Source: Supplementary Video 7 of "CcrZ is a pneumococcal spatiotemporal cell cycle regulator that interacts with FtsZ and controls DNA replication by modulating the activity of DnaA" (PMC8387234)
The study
The authors ask how the pneumococcus, an oval bacterium that grows in chains, coordinates chromosome replication with cell division. They combine gene depletion, mutants and fluorescence microscopy of live cells.

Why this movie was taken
To see whether disturbing DNA replication in general affects division. The cells carry a thermosensitive allele of dnaA (dnaA TS), the gene for the initiator of DNA replication; initiation is reduced at 40 °C. Cells were pre-incubated at 30 °C (permissive), then grown and filmed at 40 °C (non-permissive). FtsZ, the tubulin-like protein that forms the division ring (Z-ring), is fused to the cyan fluorescent protein mTurquoise2. Left: phase contrast (grey) with FtsZ-mTurquoise2 overlaid in cyan/blue. Right: apparently the same fluorescence alone, in white on black. There is no DNA marker and no control strain in the movie. One image every 15 min; the printed clock (read as h:min) runs from 00:00 to 03:30, and each time point is repeated over several file frames. Scale bar 3 µm.

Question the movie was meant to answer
Where is FtsZ in these cells after the shift to 40 °C, and does its pattern change over time and generations?

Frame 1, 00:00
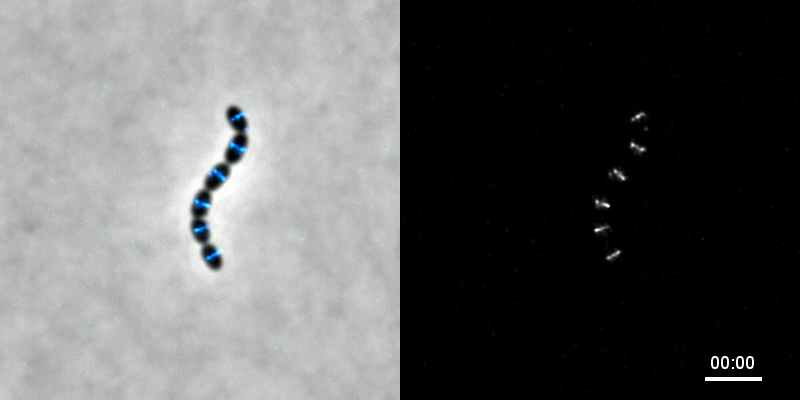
The six pneumococci in this chain are daughters that have stayed linked at their poles, and each has assembled FtsZ into a single Z-ring across its middle. The ring is seen edge-on as a band at right angles to the long axis, and it marks where the cell will build its septum. From other work, the ring recruits the enzymes that make septal and peripheral wall. As the cell elongates, FtsZ then moves from the old septum to the equators of the future daughters, guided by MapZ. Pneumococcus lacks the classical Min and Noc systems, so the chromosome itself may help to position division.

The experiment tests that link. DnaA opens the replication origin, and at 40 °C the thermosensitive allele should start fewer rounds. Rounds already under way can probably finish, so any effect on division may lag by a generation or more.

For now the division machinery looks normal: the cells are oval, similar in size (about 1.5 µm long), and carry one roughly central ring each. A faint spot near the junction between the two cells at one end of the chain may be FtsZ left from their last division. Without a DNA marker, the chromosomes' state is unknown; without a control strain, this frame is the baseline.

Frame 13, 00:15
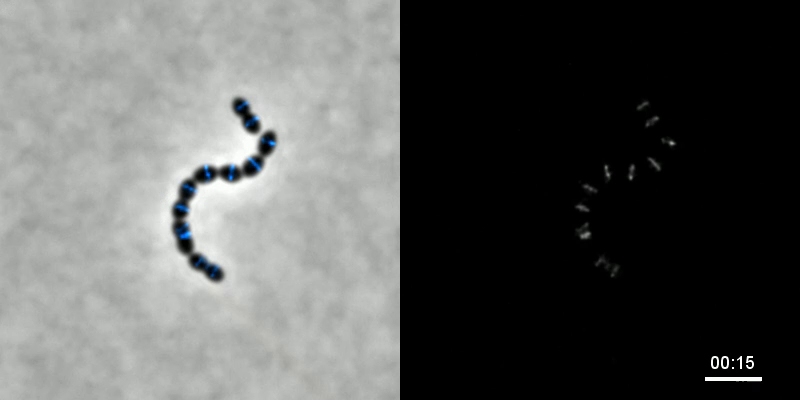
Division is proceeding in all six pneumococci: each has constricted at its ring, turning the chain into twelve daughter compartments of about 1.0-1.4 µm, some pairs still joined at an incomplete septum. In most pairs FtsZ has already left the old septum and formed a new band across each daughter's middle, the normal relocation to the future equators. One round in 15 min is fast, so the parents were probably well into their cycle, with chromosomes replicated before the shift took effect.

The pair next to the last shows the first asymmetry. FtsZ is concentrated at or beside the septum, with a fainter band in one daughter and none visible in the other. This may be relocation caught midway, or unequal assembly because a daughter lacks a properly placed chromosome; one image cannot decide. The dimmer rings elsewhere need not mean less FtsZ: sharing FtsZ between two sites should leave the total unchanged, whereas the whole field is about a third dimmer and its background noise has gone, so display scaling is the likelier reason.

The pair at the opposite end is pulling away from its neighbour, so cell separation also continues.

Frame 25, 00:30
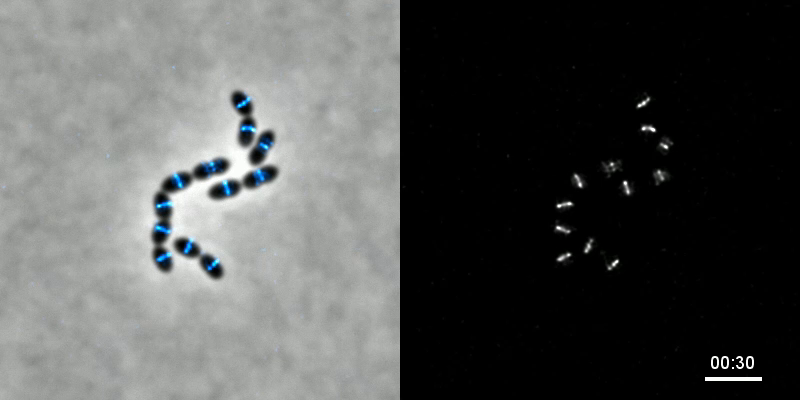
The twelve daughters are in a growth phase. Each has lengthened, from about 1.0-1.4 to 1.4-2 µm, without a completed new division, probably through peripheral wall synthesis alongside the ring; their combined outline has grown by more than a third in 15 min, a doubling time near 30 min, so the shift has not yet slowed growth. The pair that looked uneven at 00:15 now has one ring in each cell, so the daughter that lacked FtsZ was late rather than unable to build a ring. The rings look brighter, but signal and background noise have both risen across the field, so this is mostly display scaling and says little about FtsZ amount.

Three cells from the middle of the original chain are furthest along. In the longest, a waist is forming and FtsZ is spread over several spots on both sides of midcell, probably relocation beginning. The other two add fainter FtsZ mainly on one side of their ring, which could be staggered relocation or early mislocalization.

The chain has also broken into shorter pieces, so wall cleavage between daughters continues. No clear replication-linked defect is visible yet.

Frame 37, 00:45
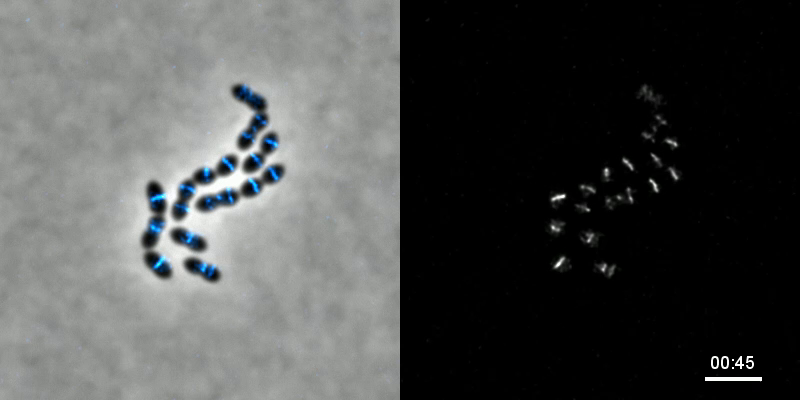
Seven or so of the twelve cells are now dividing or have divided, about 30 min after the last round, so reduced initiation has not stopped the division cycle. The three cells that led at 00:30, plus a chain neighbour, have each become two daughters with a ring across each middle. Their one-sided or scattered FtsZ was therefore staggered relocation, not early mislocalization.

In a pair just behind them, two new equatorial bands coexist with a spot at the closing septum, the expected intermediate. Another constricting cell has a clear band in one half but only patches in the other. The cell at the far end has a waist, yet its FtsZ is dim and scattered along both halves without a clear ring.

At the opposite end, five cells are longer and still undivided. Two keep a sharp ring; in two others FtsZ lies mostly to one side, leaving nearly half the cell without visible signal. This could be uneven relocation or a first sign of mispositioning; whether the empty halves acquire rings will help decide.

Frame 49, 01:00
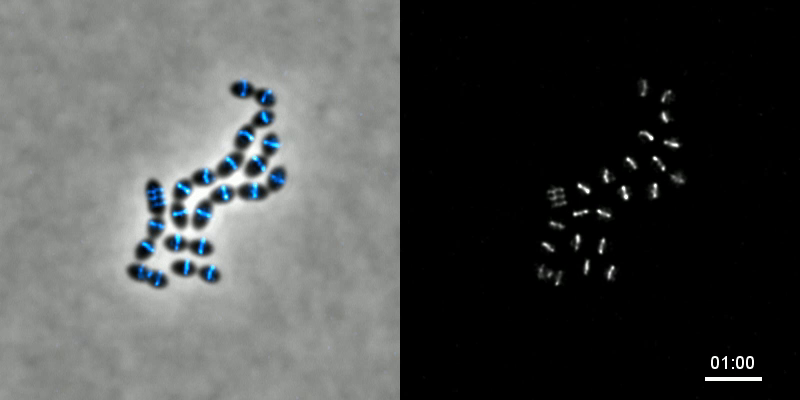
The pneumococci have nearly completed a second round of division at 40 °C: eleven of the twelve cells from 00:30 have split or are visibly constricting, and almost every daughter has one ring across its middle. The cells whose FtsZ lay mostly to one side at 00:45 have each produced two daughters with rings, so their empty halves were late in assembling FtsZ. The far-end cell with dim, scattered FtsZ has done the same, which argues against early mispositioning.

The two slowest cells had kept sharp rings. One is now constricted, with FtsZ in both halves and a spot between. The other, undivided, carries three parallel bands, probably the old ring flanked by two moving toward the daughters' equators.

One daughter at a chain end has lost its crisp band and shows faint, crossed FtsZ, perhaps reorganization or a tilted ring. Two rounds within an hour suggest that ongoing replication, or residual DnaA activity, still supports division, though chromosome content is unknown.

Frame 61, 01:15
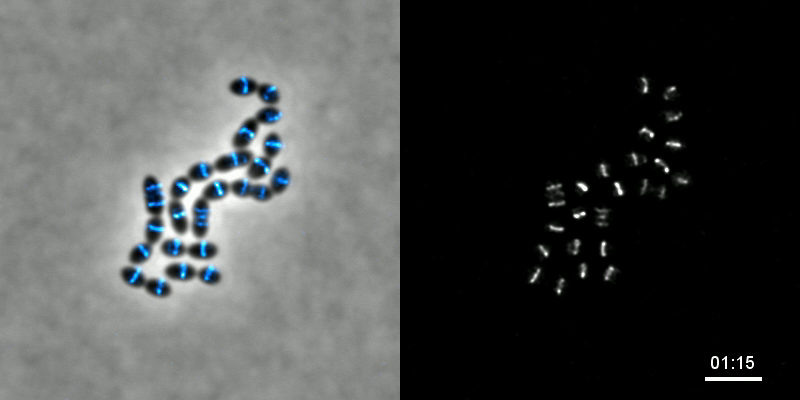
The pneumococci are mostly elongating toward a third division at 40 °C, with the leaders already moving FtsZ. In the cell that carried three bands at 01:00, the two outer bands have moved apart and strengthened, while the band between them has faded and lies somewhat off-centre. This fits FtsZ leaving the old ring for the two future equators. A longer cell nearby has gone from one sharp ring to three parallel bands, so this pattern recurs. In pneumococcus, three rings in a late-dividing cell are normal (PMC8563077). The constricted pair at the far end has resolved into two cells with one crisp ring each.

One chain cell has constricted into two halves, each with dim FtsZ. Its end neighbour, whose FtsZ was crossed and faint, shows a recognizable band again, suggesting reorganization. A lengthening cell in the adjacent chain keeps its main band near midcell, with fainter FtsZ on one side only, and a cell near the opposite chain end has exchanged its band for patches toward one pole. Similar asymmetries resolved before, so these are candidates for mislocalization, not proof of it.

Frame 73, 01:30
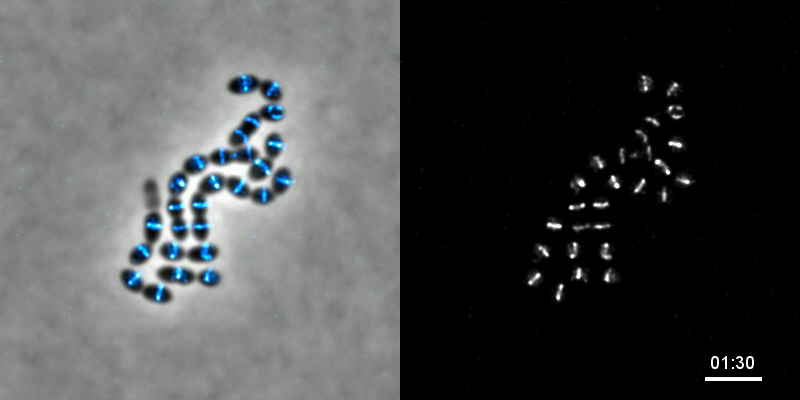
One pneumococcus has died. The chain-end cell with three unevenly spaced FtsZ bands is now a pale, two-lobed ghost without FtsZ signal, so it has lost its dense cytoplasm, and probably its envelope integrity, within 15 min. In pneumococcus, the autolysin LytA can drive such lysis. A faulty septum or replication stress could be the trigger, but one death without a control strain could also be sporadic. Its linked neighbour keeps a sharp ring.

Elsewhere the third division continues. The other three-banded cell has become two daughters with one ring each, supporting normal relocation there. Its neighbour in the parallel chain and two cells further along have also divided or are constricting, with a band in each half. The dim constricted pair now has clear rings, so those were assembling late.

Several undivided cells instead hold FtsZ as patches, and the cell with polar patches now shows a loop-like pattern. Early relocation, a tilted ring or disorganization could each explain this.

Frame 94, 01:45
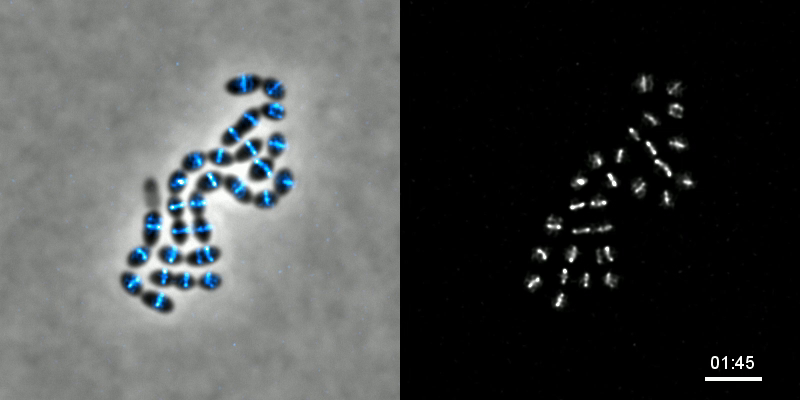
The third round is proceeding more slowly and less synchronously than the first two: I count about 28 living pneumococci, against roughly 23 daughters at 01:00. Growth has slowed as well: the cells' combined outline gained nearly 40% per 15 min at first but only about 9% in this interval, so division is not slowing alone. Fewer replication starts could be lengthening the cycle, but heat, crowding or imaging stress could too, and there is no control strain.

FtsZ still relocates and supports division. The long cell with a patchy cluster near its middle has become two daughters, each with a ring, so that cluster was probably relocation under way. Its neighbour, which held an irregular patch toward one side, now has two bands about 0.55 µm apart on either side of midcell, one weaker than the other, probably FtsZ starting toward two new sites. The band-spot-band pair has resolved into two cells with a clear ring each.

Other cells are less settled. The ghost's neighbour has lengthened and gained faint FtsZ beside its ring, mostly on one side, while a curved-chain cell has exchanged its sharp ring for patches. The loop-like pattern near the chain end persists in altered form, so it is slow to become a simple band. The ghost is unchanged, and no further lysis is visible.

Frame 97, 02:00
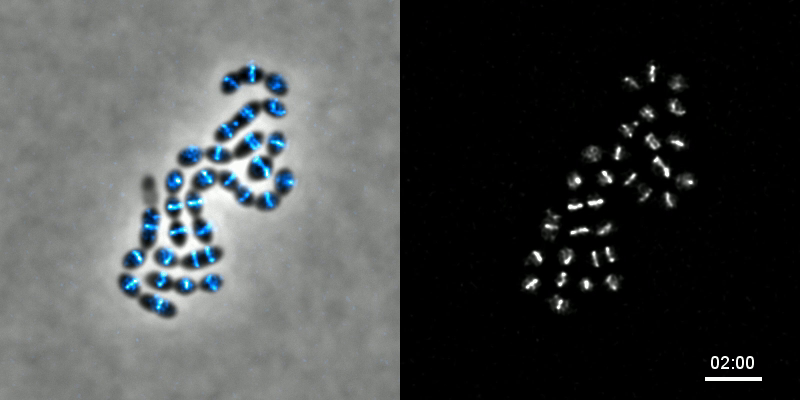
Division is now slow and uneven: only two pneumococci completed a split in this interval, giving about 30 living cells. Both fit normal relocation. The curved-chain cell whose FtsZ had become patchy has made two small daughters, each with a band, and the long cell at the free chain end has also divided into two ringed cells. The two close bands flanking midcell at 01:45 have moved further apart, to about 0.75 µm, and are now equally strong, as expected for FtsZ moving toward two future equators. The ghost's neighbour now carries FtsZ on both sides of its persistent ring, so it too may be relocating.

Other cells fit less well. One elongated cell has turned its off-centre ring into two close bands, leaving its longer part without visible FtsZ. A neighbouring broad, rounded cell keeps an off-centre band, and a third has lost its band to scattered patches. FtsZ is diffuse in about six of the 30 cells, whereas at 01:00 every daughter held it in bands or spots. Poor chromosome guidance could underlie these patterns, but tilt or staggered relocation remains possible.

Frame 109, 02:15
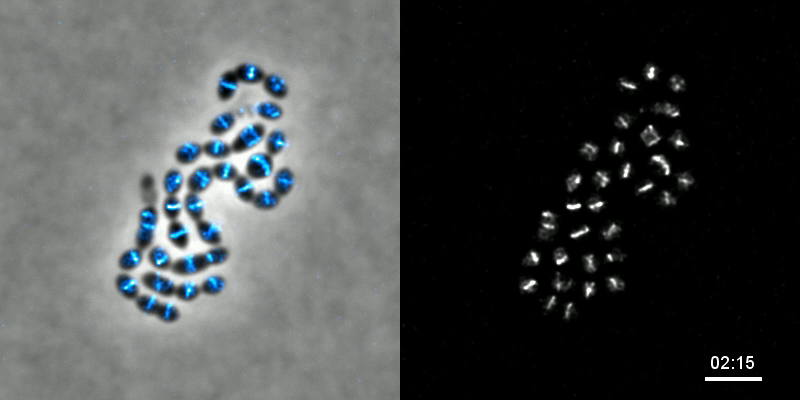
A second pneumococcus has lysed. In the long constricted pair with FtsZ in both halves and a spot between, one half has vanished, leaving only faint FtsZ specks, while the other half stays dark with patchy FtsZ. Because only one of the two still-joined sisters emptied, they had probably already sealed off from each other. Loss so close to septum completion makes a wall fault at the septum, or autolysis triggered by replication stress, plausible, but neither is shown.

Normal division continues in places: the long cell with a midcell FtsZ cluster is now two cells with a band each, and I count about 31 living compartments. However, the cell whose two bands flanked midcell is pinching off a smaller compartment, about half the length of the other, suggesting that its division plane was misplaced.

The ghost's neighbour keeps its ring near midcell and has built a strong band in the half nearer the ghost, while the opposite half holds only diffuse FtsZ, so the two future equators are filling unequally. The elongated cell's close bands have become a box-like pattern, and the rounded cell's band has become an off-centre arc. FtsZ is thus staying disordered in these wide cells, as poor chromosome guidance might predict, although tilt could contribute.

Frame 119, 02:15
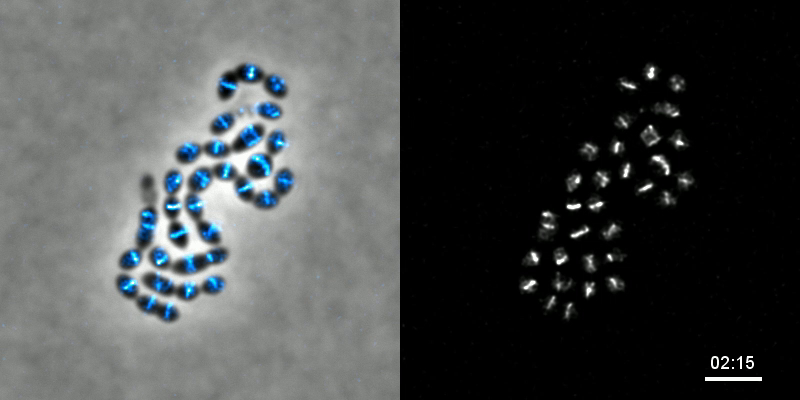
No biological time has passed: this is the same 02:15 time point, and the cells, both lysed remnants and every FtsZ pattern are unchanged. It therefore says nothing about how stable the box-like or arc-shaped FtsZ is.

The repeated view does show that disordered FtsZ is not confined to the wide cells. Many ordinary-sized pneumococci also carry crossed or patchy FtsZ, while others, including three or four in the middle of the group, keep a single crisp band across the cell. The phenotype is thus mixed between neighbours, as might be expected if residual DnaA lets some cells start replication on time and others late, though no DNA marker tests this. One small, round cell shows FtsZ as a loop with a dim centre, probably a ring seen partly face-on, so tilt explains some of the irregular patterns.

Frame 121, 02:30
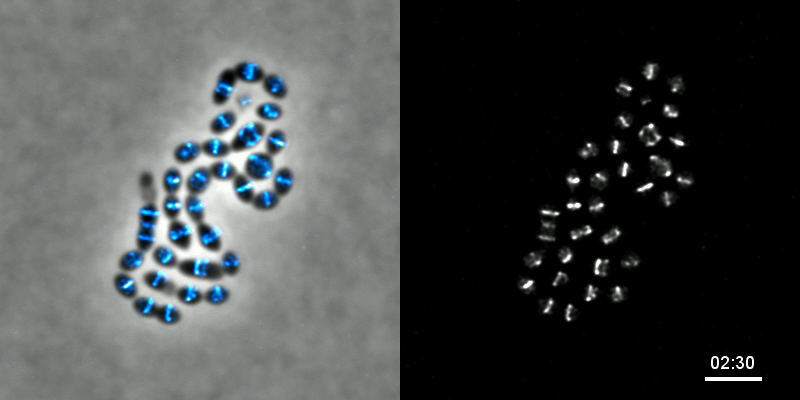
Cell loss is now keeping pace with division. A third pneumococcus has lysed: in the long cell with patchy FtsZ in the lower chains, one end has faded to a pale remnant, while the other end stays dark with a distinct band. That cell showed no waist at 02:15, yet only one end lost its contents, so a membrane or septum had probably already closed between the two halves. As in the second loss, one compartment died and its partner survived, which fits envelope failure around division, though the trigger remains unknown.

The first ghost's neighbour now has a band in each half and a fainter one between them, so the lagging half has caught up and its relocation is balanced again.

The unequal division has finished, leaving a small cell of about 1 µm with dim, patchy FtsZ beside a sister about 2.1 µm long. In that sister, FtsZ forms two linked bands near midcell and has not reached the long ends. The rounded cell has swollen to about 1.2 µm wide, against about 0.7 µm for typical cells, and its arc has broken into scattered patches, while the box-like FtsZ is now an irregular loop. Growth is therefore outlasting orderly ring assembly in some cells, possibly through disturbed chromosome guidance.

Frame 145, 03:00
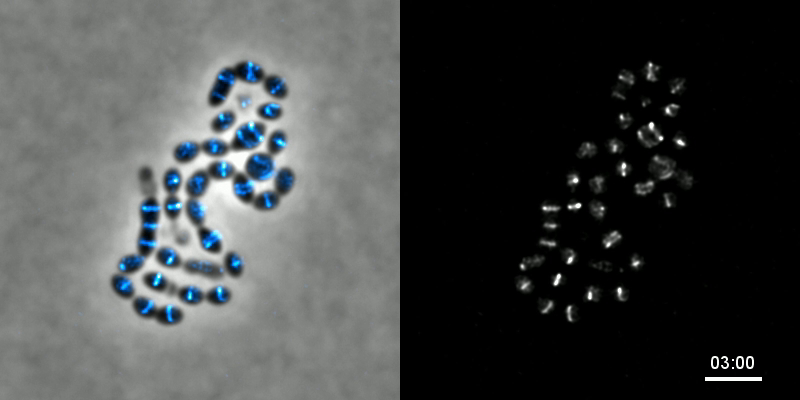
Lysis has now overtaken division: two more pneumococci have died, making five, and I see no completed split, so the living count has fallen from about 31 to 29. The long sister from the unequal division still had its two bands clustered near midcell, slightly further apart, at 02:45; by 03:00 it is a pale remnant with FtsZ specks. A pear-shaped cell with an off-axis band has also faded. Neither showed a clear waist beforehand, so lysis does not require visible constriction. Disturbed wall growth, perhaps following replication stress, is one explanation; the trigger remains unknown.

Survivors still move FtsZ. In the first ghost's neighbour, the outer bands have moved apart as the cell lengthened, but its central ring persists over a shallow waist, so relocation is not leading promptly to septation. The cell at the top chain end went from one band to three at 02:45 and then to two, wider apart. The swollen cell, now nearly spherical and about 1.3 µm across, keeps scattered FtsZ, the neighbouring loop persists, and two nearby cells have lost sharp rings, one to paired bands, the other to diffuse signal. The whole field is dimmer at 03:00, so only the change in pattern is informative. Disorder is spreading, though some rings remain crisp.

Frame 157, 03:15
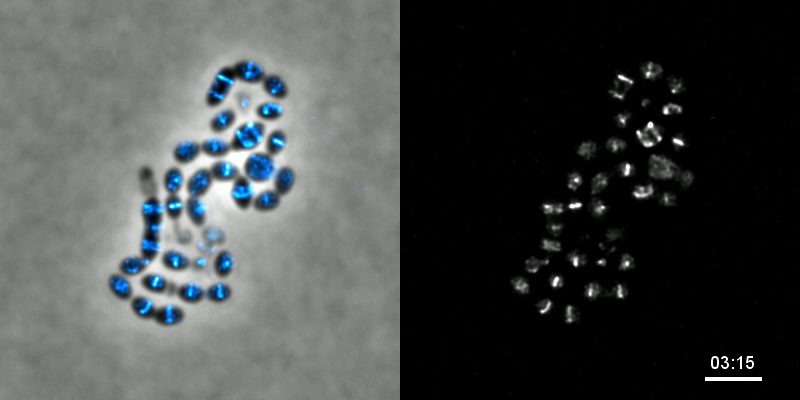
A sixth pneumococcus has lysed: the tapered cell at the end of the inner chain, which held paired FtsZ bands and no clear waist, is now a pale remnant with FtsZ specks. The long ghost beside it has broken into fragments, so its wall is probably being degraded. Again lysis did not need late constriction. Autolysin released by dying cells might contribute to the clustering, but this is a guess.

I see no completed split. In the first ghost's neighbour the central FtsZ band has dimmed and shortened even though the field has brightened, so FtsZ is leaving the old septum. The waist there is no deeper than at 02:30-03:00, about 0.55 µm; it stands out because the two halves have lengthened and widened. FtsZ is thus relocating while septation lags. Its outer bands have become box-like pairs, so FtsZ seems to be reorganizing in the future daughters before the mother has divided.

The swollen cell is still intact, with FtsZ in a diffuse mesh, while its neighbour keeps a corner-bright loop. Elsewhere some sharp bands have become spots, yet a few crisp rings remain. FtsZ can therefore still assemble; its organization and timing now differ between neighbours.

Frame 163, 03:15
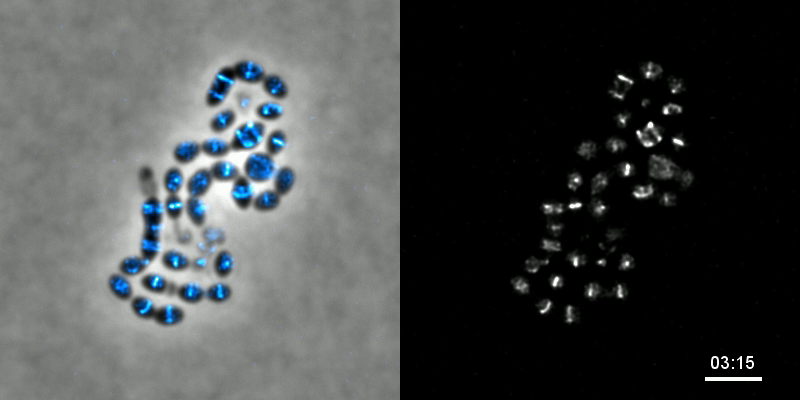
No biological time has passed: this is still the 03:15 time point, and the living cells, lysed remnants and FtsZ patterns are unchanged. It cannot show whether the late septation in the first ghost's neighbour is advancing or whether the disordered FtsZ is stable.

I count about 28 living pneumococci, roughly the number at 01:45, so the population has made no net gain in 90 min, as lysis offset the few late divisions.

The two widest cells probably differ in kind. The corner-bright loop has a dimmer centre, so it could be a tilted ring or two bands linked at their edges. In the swollen cell, FtsZ fills most of the cell as a mesh, which tilt of a single ring would not readily produce, so real disorganization is likelier there. Disturbed chromosome guidance remains a candidate cause, but abnormal wall growth could equally prevent ring assembly.

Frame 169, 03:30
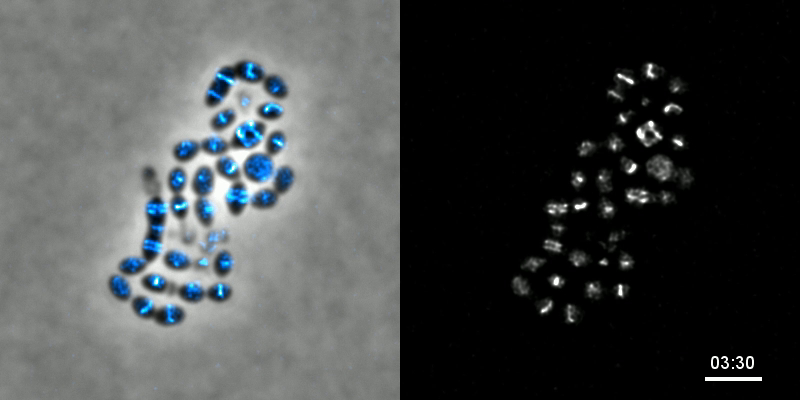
The population has stalled: about 28 pneumococci remain alive, with no new lysis and no completed split, yet FtsZ is still moving. In the first ghost's neighbour, a short central band persists at a waist that has not deepened, while the box-like outer pairs have become clearer parallel doublets. FtsZ therefore seems to be starting its next relocation in both halves before the mother has divided. Beside the swollen cell, a pear-shaped cell has similarly gone from an irregular band to two close bands, while the long cell at the top chain end keeps the two well-separated bands it already had at 03:15.

The wide neighbour's corner-bright loop has a darker centre, strengthening the case for tilted or linked bands. The swollen cell stays a near-sphere about 1.3 µm across and still has only an FtsZ mesh, as if it has lost a usable division axis. In pneumococci depleted of FtsZ, cells likewise become enlarged spheres that autolyse through LytA (PMC8687745); here FtsZ is present but not in a ring.

Overall, single midcell rings and normal relocation dominated the first two rounds; later, paired, off-centre and diffuse patterns appeared alongside slow growth, slow division and lysis. That delay fits gradual loss of replication, possibly acting through chromosome guidance, but without a control or DNA marker, heat or imaging stress remains possible.

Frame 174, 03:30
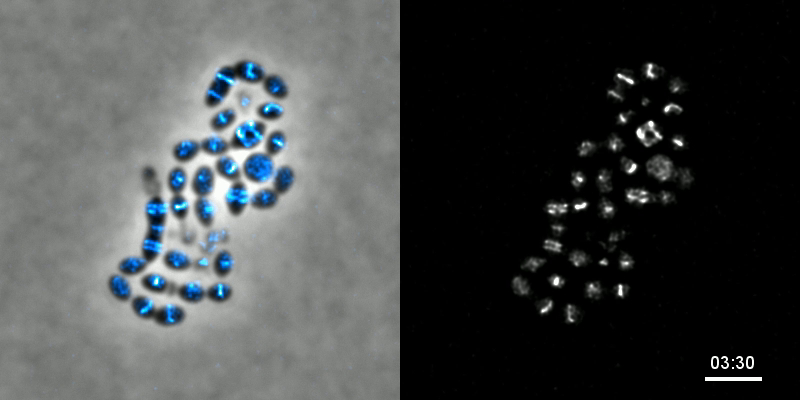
No biological time has passed: this is the same 03:30 time point, and the living pneumococci, lysed remnants and FtsZ patterns are unchanged. It cannot show whether the first ghost's neighbour will finish its septum or whether the swollen cell will survive.

The final state does separate two defects. Of about 28 living cells, nearly half carry FtsZ as diffuse or patchy signal without a clear ring, and most of these are still ordinary-sized ovals. Ring disorder therefore does not require swelling. It may come first, with swelling following only where wall growth loses its axis, though that order is a guess. FtsZ itself remains visible in these cells, so assembly or positioning is a likelier fault than complete loss of the protein. Neighbours with one crisp ring show that 40 °C does not prevent assembly in every cell, but only a DNA marker could tie the difference to replication.

